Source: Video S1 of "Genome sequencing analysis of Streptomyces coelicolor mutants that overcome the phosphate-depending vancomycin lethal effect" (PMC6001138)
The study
The author selects S. coelicolor mutants on vancomycin in phosphate-rich medium, sequences their genomes, and compares their antibiotic resistance and growth with the strains they came from.

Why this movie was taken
It is one of six time-lapse movies, two of parental strains and four of selected mutants. This one shows the parental strain W1, which is wild-type M145 carrying the integrated plasmid pVJ-neo (extra copies of the vanS and vanR regulator genes, and a kanamycin-resistance gene driven by the vanJ promoter). Spores were loaded into a CellASIC ONIX B04A microfluidic plate and TSB liquid medium was pumped through constantly, with no vancomycin. Single panel, greyscale, no fluorescent marker; the text calls the imaging phase contrast, the caption bright field. 100x oil objective. One image every 10 min for 20 h (121 frames), played at 4 frames per second. No printed clock or scale bar.

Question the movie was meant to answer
How do spores of this parental strain develop over 20 h in medium without antibiotic, as a reference for the mutants?

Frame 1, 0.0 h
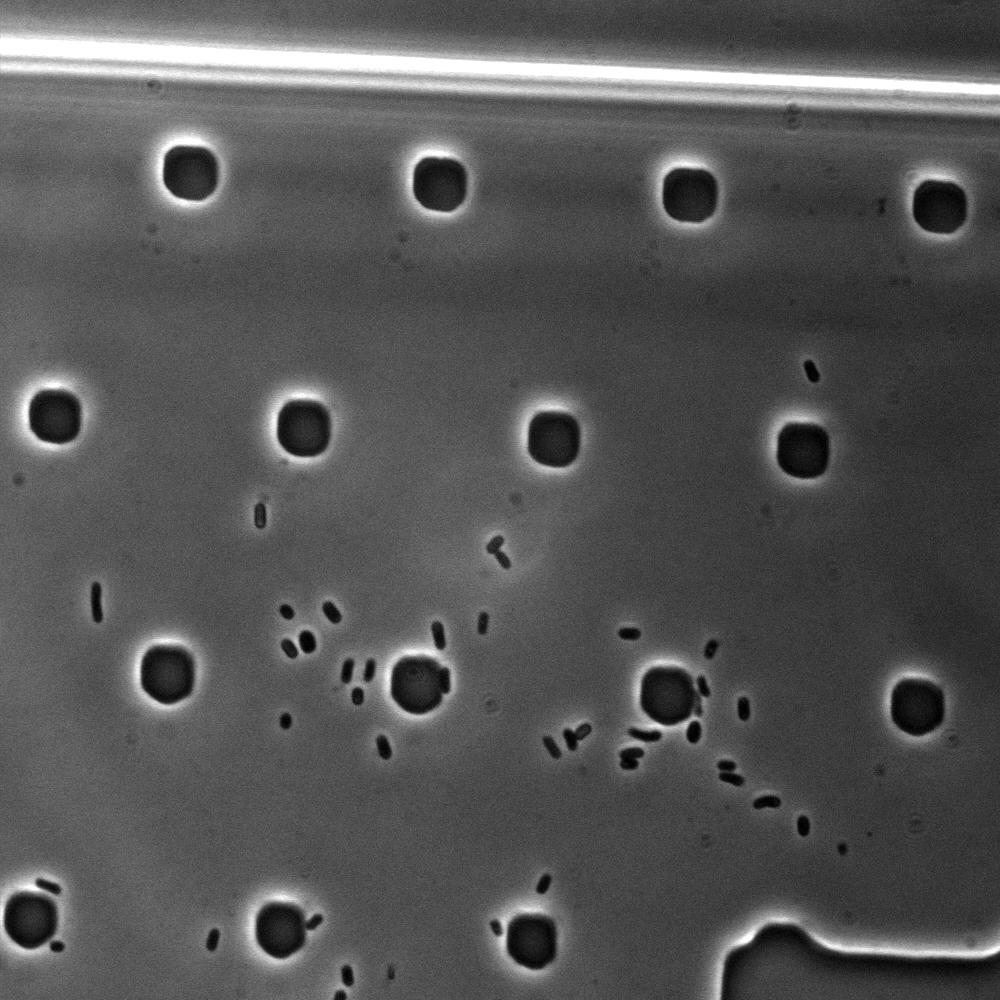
These are spores of *Streptomyces coelicolor*, a filamentous soil bacterium, trapped in a shallow chamber between support pillars while TSB flows past. In this species, a spore given water and nutrients normally rehydrates, swells and sends out one or two germ tubes. The tubes extend only at their tips, where DivIVA-based complexes direct new wall synthesis. New tips then arise along the sides as branches, and infrequent cross-walls leave long multigenomic compartments, building a mycelium.

W1 carries extra *vanS* and *vanR*. From other work, VanS activates VanR when vancomycin is present, switching on enzymes that replace D-Ala-D-Ala wall precursors with D-Ala-D-Lac. Without the drug, VanS keeps VanR dephosphorylated, so this system should be silent here. The movie therefore tests whether W1 germinates and grows normally, as a baseline for the mutants.

At the start, a few dozen spores are scattered singly or in small clusters, and none has a discernible germ tube. Most are short, smooth ovals; the longer, sometimes bent rods are probably sister spores that have not separated. Most are phase-dark, although dormant spores are typically refractile, so they may already have taken up water. The few paler ones could be less hydrated or simply at another focal height.

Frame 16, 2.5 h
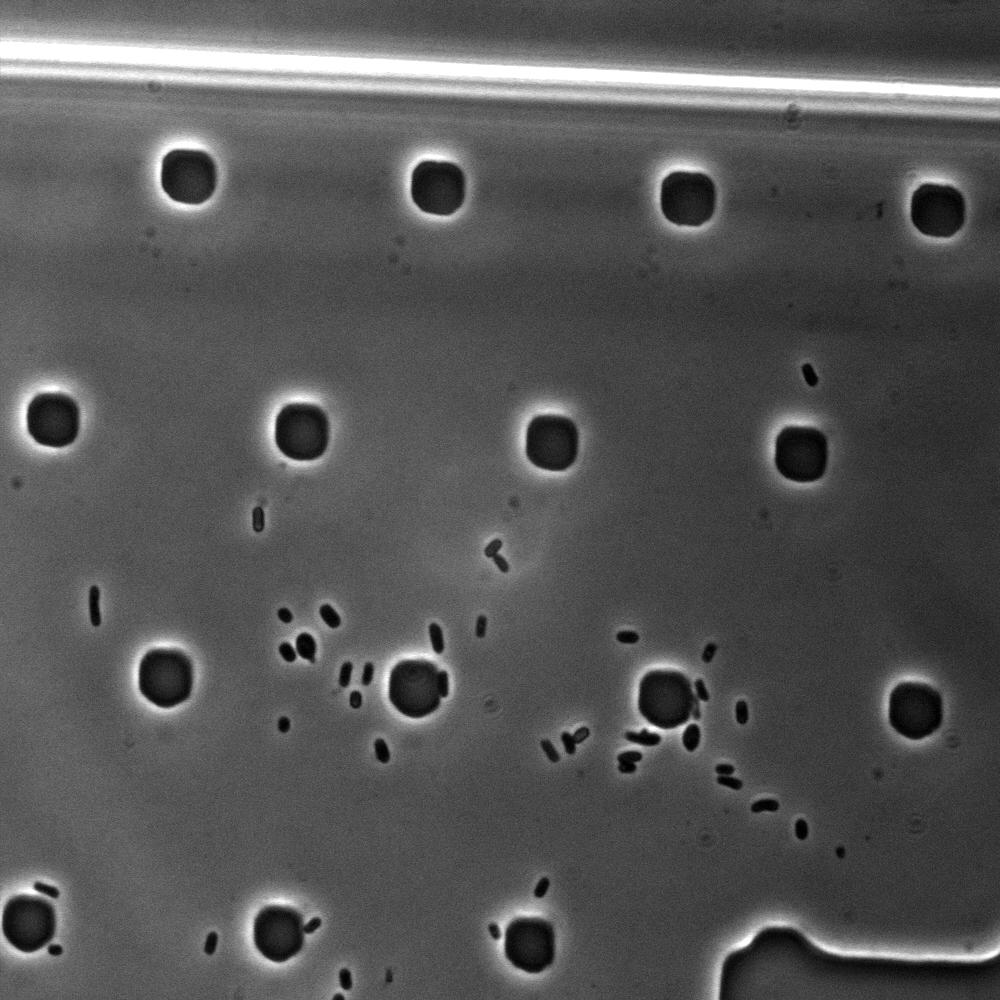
The first spores are breaking dormancy, two of them almost together. In the bent pair beside the right-hand pillar, a small bump rises from the flank from about 1.3 h and is distinct by 2.0 h. One of the plumper spores in the loose group left of the central cluster, called the first germling from here on, swells by about a third in outline area over the first 2 h and then, at about 2.3 h, pushes a short, pointed bump from one end. Both bumps are most likely emerging germ tubes. A second plump spore beneath the same right-hand pillar is also visibly fatter, so it may be next.

Swelling before outgrowth fits what is known from other work: spores darken, take up water, swell and rebuild their wall before a tube emerges (PMC5693915). Growth then shifts from the whole surface to one site, where DivIVA probably marks the new tip. None of these molecules is visible here.

Most other spores have nearly kept their size and outline, so germination is asynchronous despite shared medium, probably reflecting differences in spore maturity or reserves. The pale spore touching the first germling has darkened, consistent with hydration.

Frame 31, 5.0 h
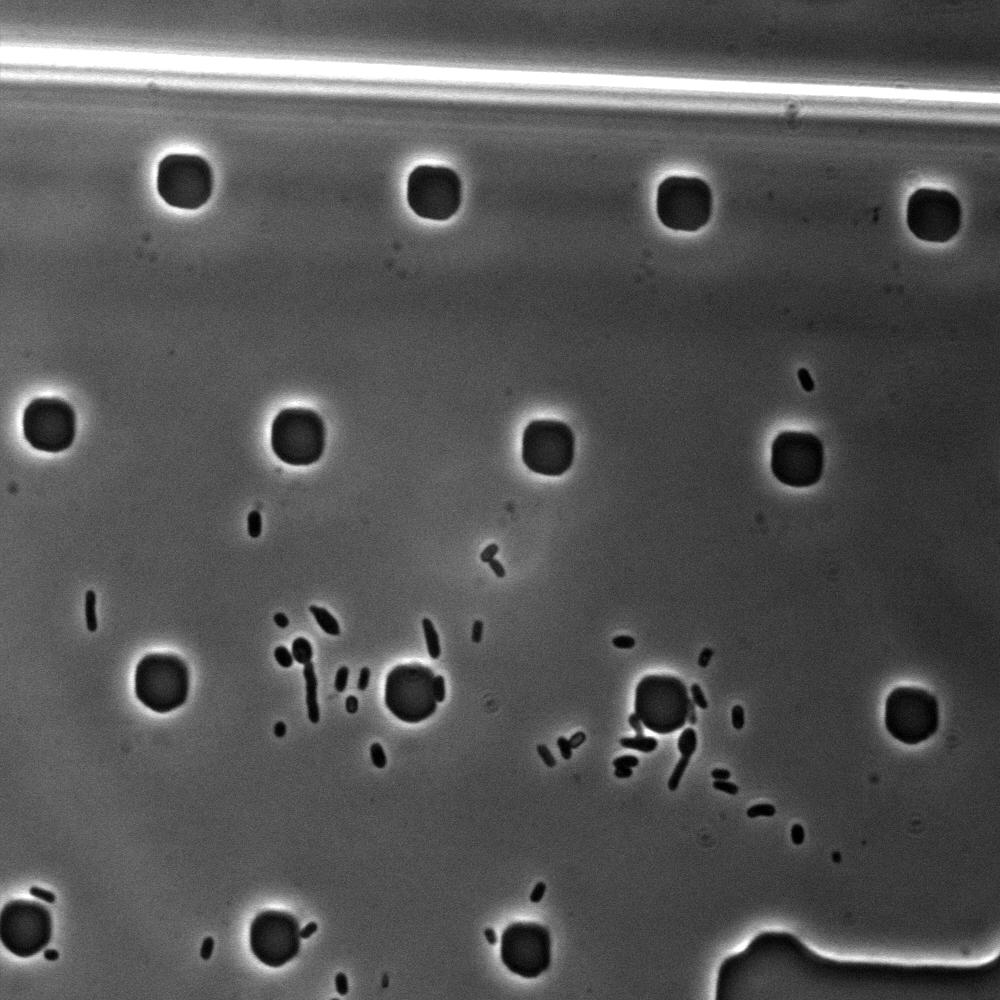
Germination has moved from swelling to polar outgrowth, though only in a few spores. The bump on the first germling is confirmed as a germ tube, which lengthens at a steady or slightly rising rate to about twice the spore's length. The spore body hardly enlarges meanwhile, as expected if new wall is added mainly at the tip, probably paid for by reserves and incoming TSB.

The second plump spore, beneath the pillar to the right, tapers by about 3.0 h and has a clear tube by 3.3 h, which is roughly half as long as the first germling's by 5.0 h. The bent pair's bump draws out over the same hours into a thin, pale tube that squeezes along the pillar. Near the first germling, one spore tapers to a point from about 4.7 h, and another by the central pillar is lengthening, so both are probably establishing a growing pole.

An isolated pale-centred spore turns uniformly dark by 3.3 h while similar spores stay pale, which favours hydration over focus. Most others remain unchanged.

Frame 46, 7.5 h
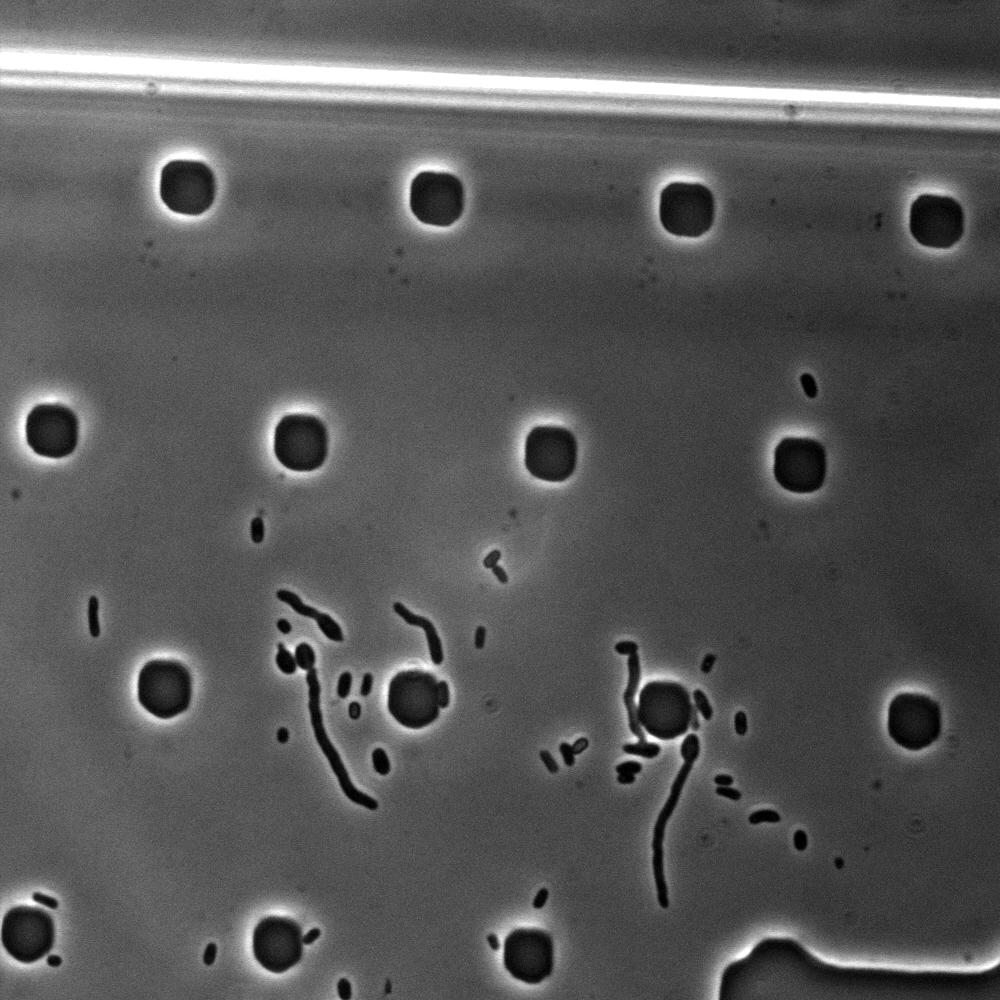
Tip growth now dominates: the five germinating spores are becoming young hyphae. The first germ tube nearly triples in length, faster near the end of the interval, and the second goes from about half the first's length to about nine-tenths of it. Both tubes keep nearly constant width and their spore bodies stay the same size, as expected if turgor stretches new wall mainly at the tip while the older wall stays rigid. The acceleration probably reflects a longer cell making more wall precursors to supply one tip.

The tapering spore and the one by the central pillar now carry clear, curving tubes, confirming both had established a growing pole. The bent pair's tube grows up along the pillar and reaches an ungerminated spore by 7.5 h; nothing suggests fusion.

A spore touching the first germling shows a small bump, possibly a sixth germination. No branches or clear cross-walls are visible yet, and most spores remain unchanged.

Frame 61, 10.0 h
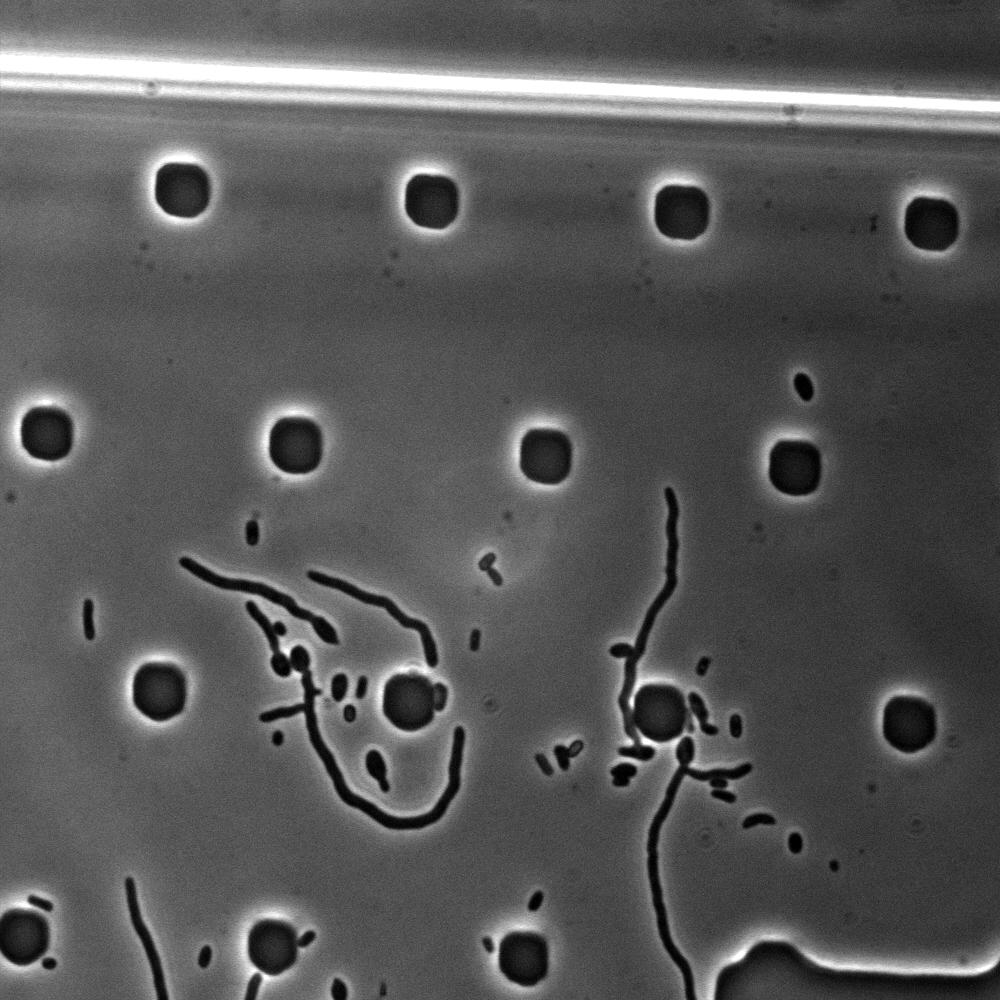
W1 has moved from simple tube extension to branching, the step that turns one growing tip into several. By 8.8 h the first germling puts out a side branch close to its spore, far behind its leading tip, with a smaller bump opposite. The second germling starts a branch, or a second germ tube, at its spore-tube junction at the same time, and by 10.0 h this has grown past a pair of ungerminated spores. In this species, branches usually arise from DivIVA foci that split off the tip complex, stay behind on the wall and grow (PMC3297577), which probably happened here.

Branching has not stalled the main tip: the first tube roughly doubles in length while curving round, adding more than in the previous interval, so wall supply probably now supports several tips. The bent pair's tube grows well past the spore it touched, supporting contact without fusion.

Germination also continues. The suspected sixth is confirmed by a clear tube, and from about 9.3 h the plump spore inside the curve and a spore on the right flank of the right-hand pillar sprout short ones. Hyphae entering from below show growth beyond the field. Many spores still remain unchanged.

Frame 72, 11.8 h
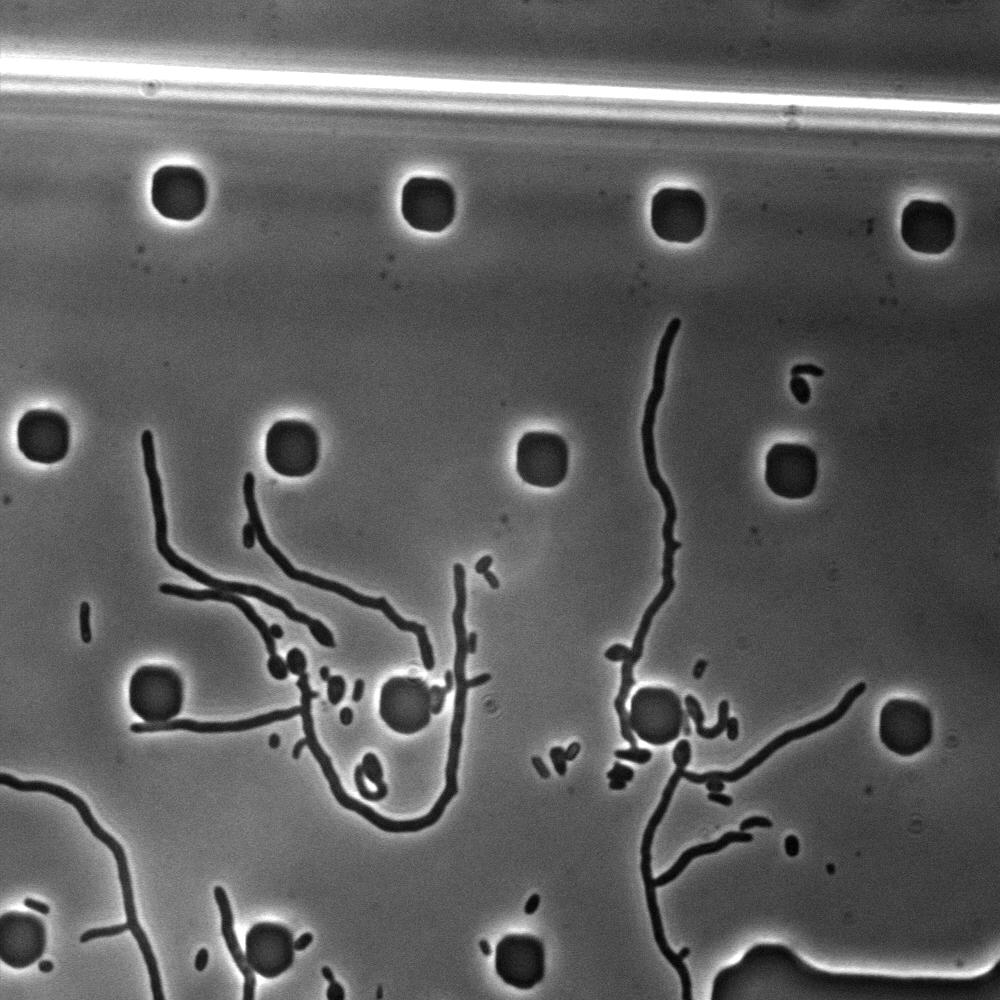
W1 is now adding tips while its existing ones still speed up. The first germling's leading tip advances about 40% faster than its average over the previous interval, at roughly four spore lengths an hour, while its side branch more than triples in length, so wall supply still seems to meet demand. The second germling sends out a mid-tube branch from about 10.5 h, a hypha from below starts one by about 11.0 h, and the first germling's far arm bears one by 11.5 h. New stubs lie well behind the tips, fitting branch sites left in older wall, though the bump opposite the first branch has stalled.

The sixth germling's tip meets another hypha around 10.7 h, then turns alongside it without visible fusion. The plump spore's tube curls back on itself, probably through uneven tip growth or an obstruction.

A late wave of spores germinates. A spore on the flank of the central pillar sprouts around 10.5 h, with a tube that turns up beside the first germling's far arm, and one in the group right of the first germling sprouts around 11.2 h. The isolated spore near the upper-right pillar, which has swelled by about 80% in area since the start, sprouts at about 10.5 h. Many others remain unchanged.

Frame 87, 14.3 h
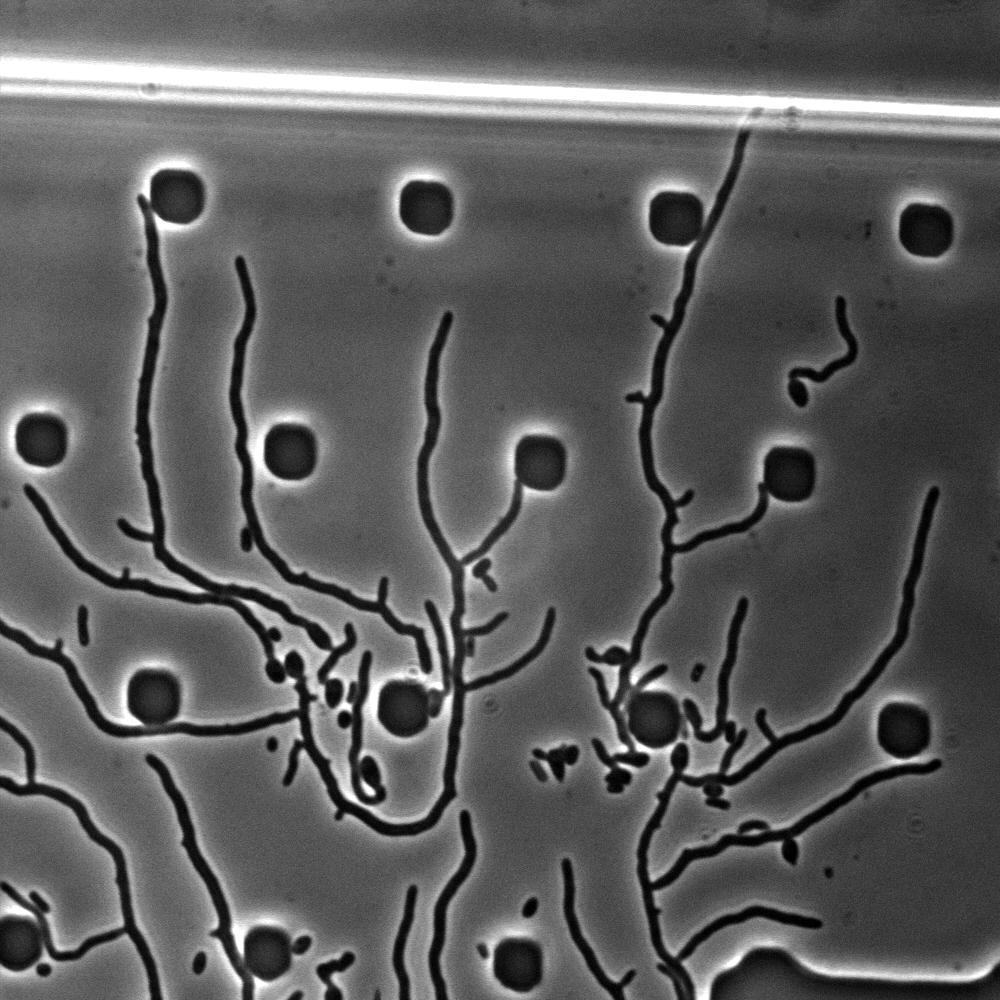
W1's mycelium is now expanding by multiplying tips. The leading tips of several germlings advance similar distances and gain little further speed, while new branches appear on nearly every long hypha. Per-tip elongation is probably approaching its limit, so extra wall-making capacity goes into more tips.

Branches still trail the apex. On the bent pair's hypha, a stub appears by 14.0 h about where the tip stood at 11.8 h, so this wall waited roughly two hours before branching. That fits DivIVA foci left behind and maturing, though none is visible; in one published sequence a branch followed within about half an hour (PMC3297577), so this site was slow. The first germling branches at a bend its tip made around 12.3 h.

The bent pair's tip meets a pillar at 12.7 h, slides round it and reaches the bright edge of the pillar chamber by 14.3 h, so obstacles redirect growth without stopping it. The plump spore's curled tube likewise escapes and straightens.

New growth also starts around the right-hand pillar. From about 13 h the spore that the bent pair's tube had touched sends out a tube, the bent pair itself sprouts again, and by 14.3 h a spore against the second germling's branch has swollen and begun to taper. Others remain dormant-looking.

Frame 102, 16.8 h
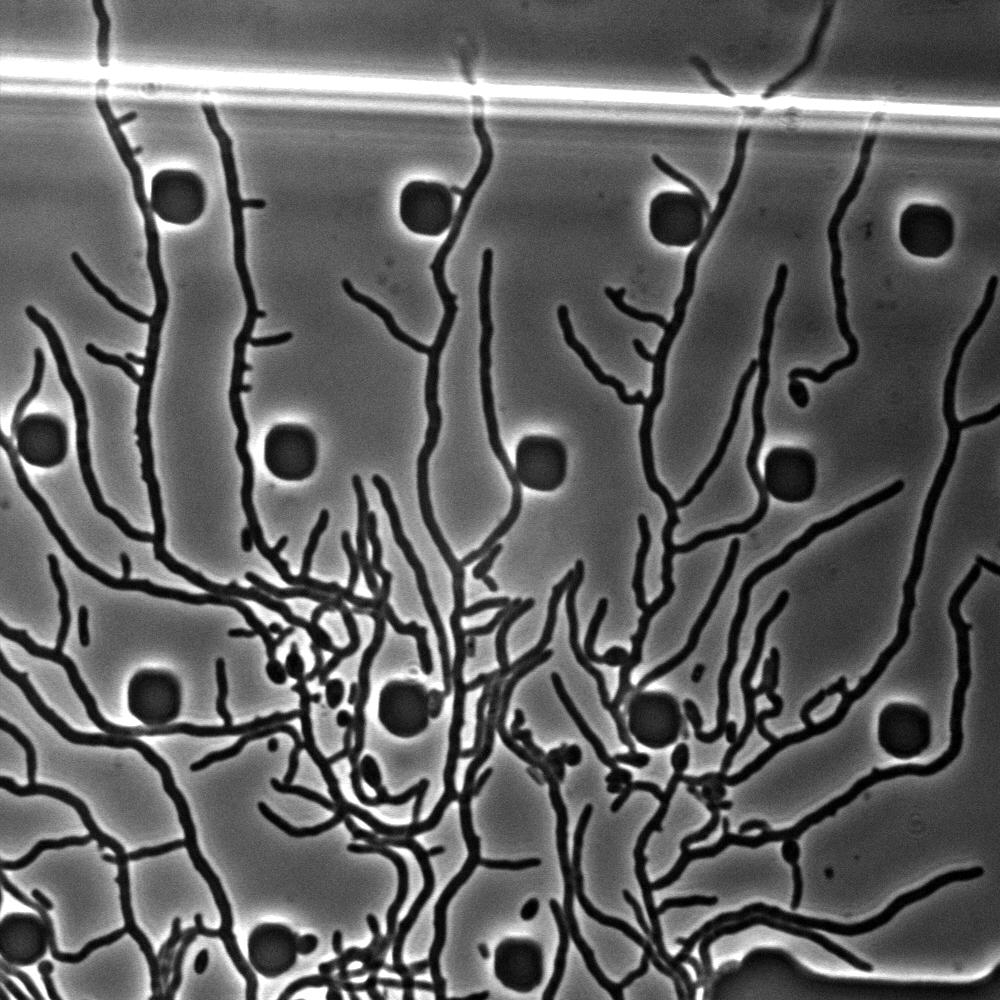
W1's mycelium is filling in behind its frontier: leading tips keep exploring while many older hyphae become branch-bearing trunks. Visible hyphal length roughly doubles over the interval while each leading tip moves at nearly the same speed, so new tips, with some hyphae entering from below, now bring most of the growth. This is expected if wall supply exceeds what existing tips can use.

The two left-hand trunks belong to the tapering spore and the spore by the central pillar. On both, stubs appear by 16.8 h in wall that the tips laid down around 15.2 h, a lag of about 1.5 h or less. On the central-pillar spore's trunk, only one of several closely spaced stubs elongates strongly; the rest lag, possibly through competition for DivIVA or wall precursors.

The isolated late spore's tube is still unbranched but speeds up, resembling the first germlings at a younger age. The swollen spore against the second germling's branch has a clear tube by 15.0 h, while several others stay unchanged.

Hyphae from below reach the first germling's loop around 15 h, then cross it or turn alongside, without visible fusion. The chamber's bright edge is a step that hyphae can pass: the bent pair's tip emerges beyond it at 14.5 h and others follow.

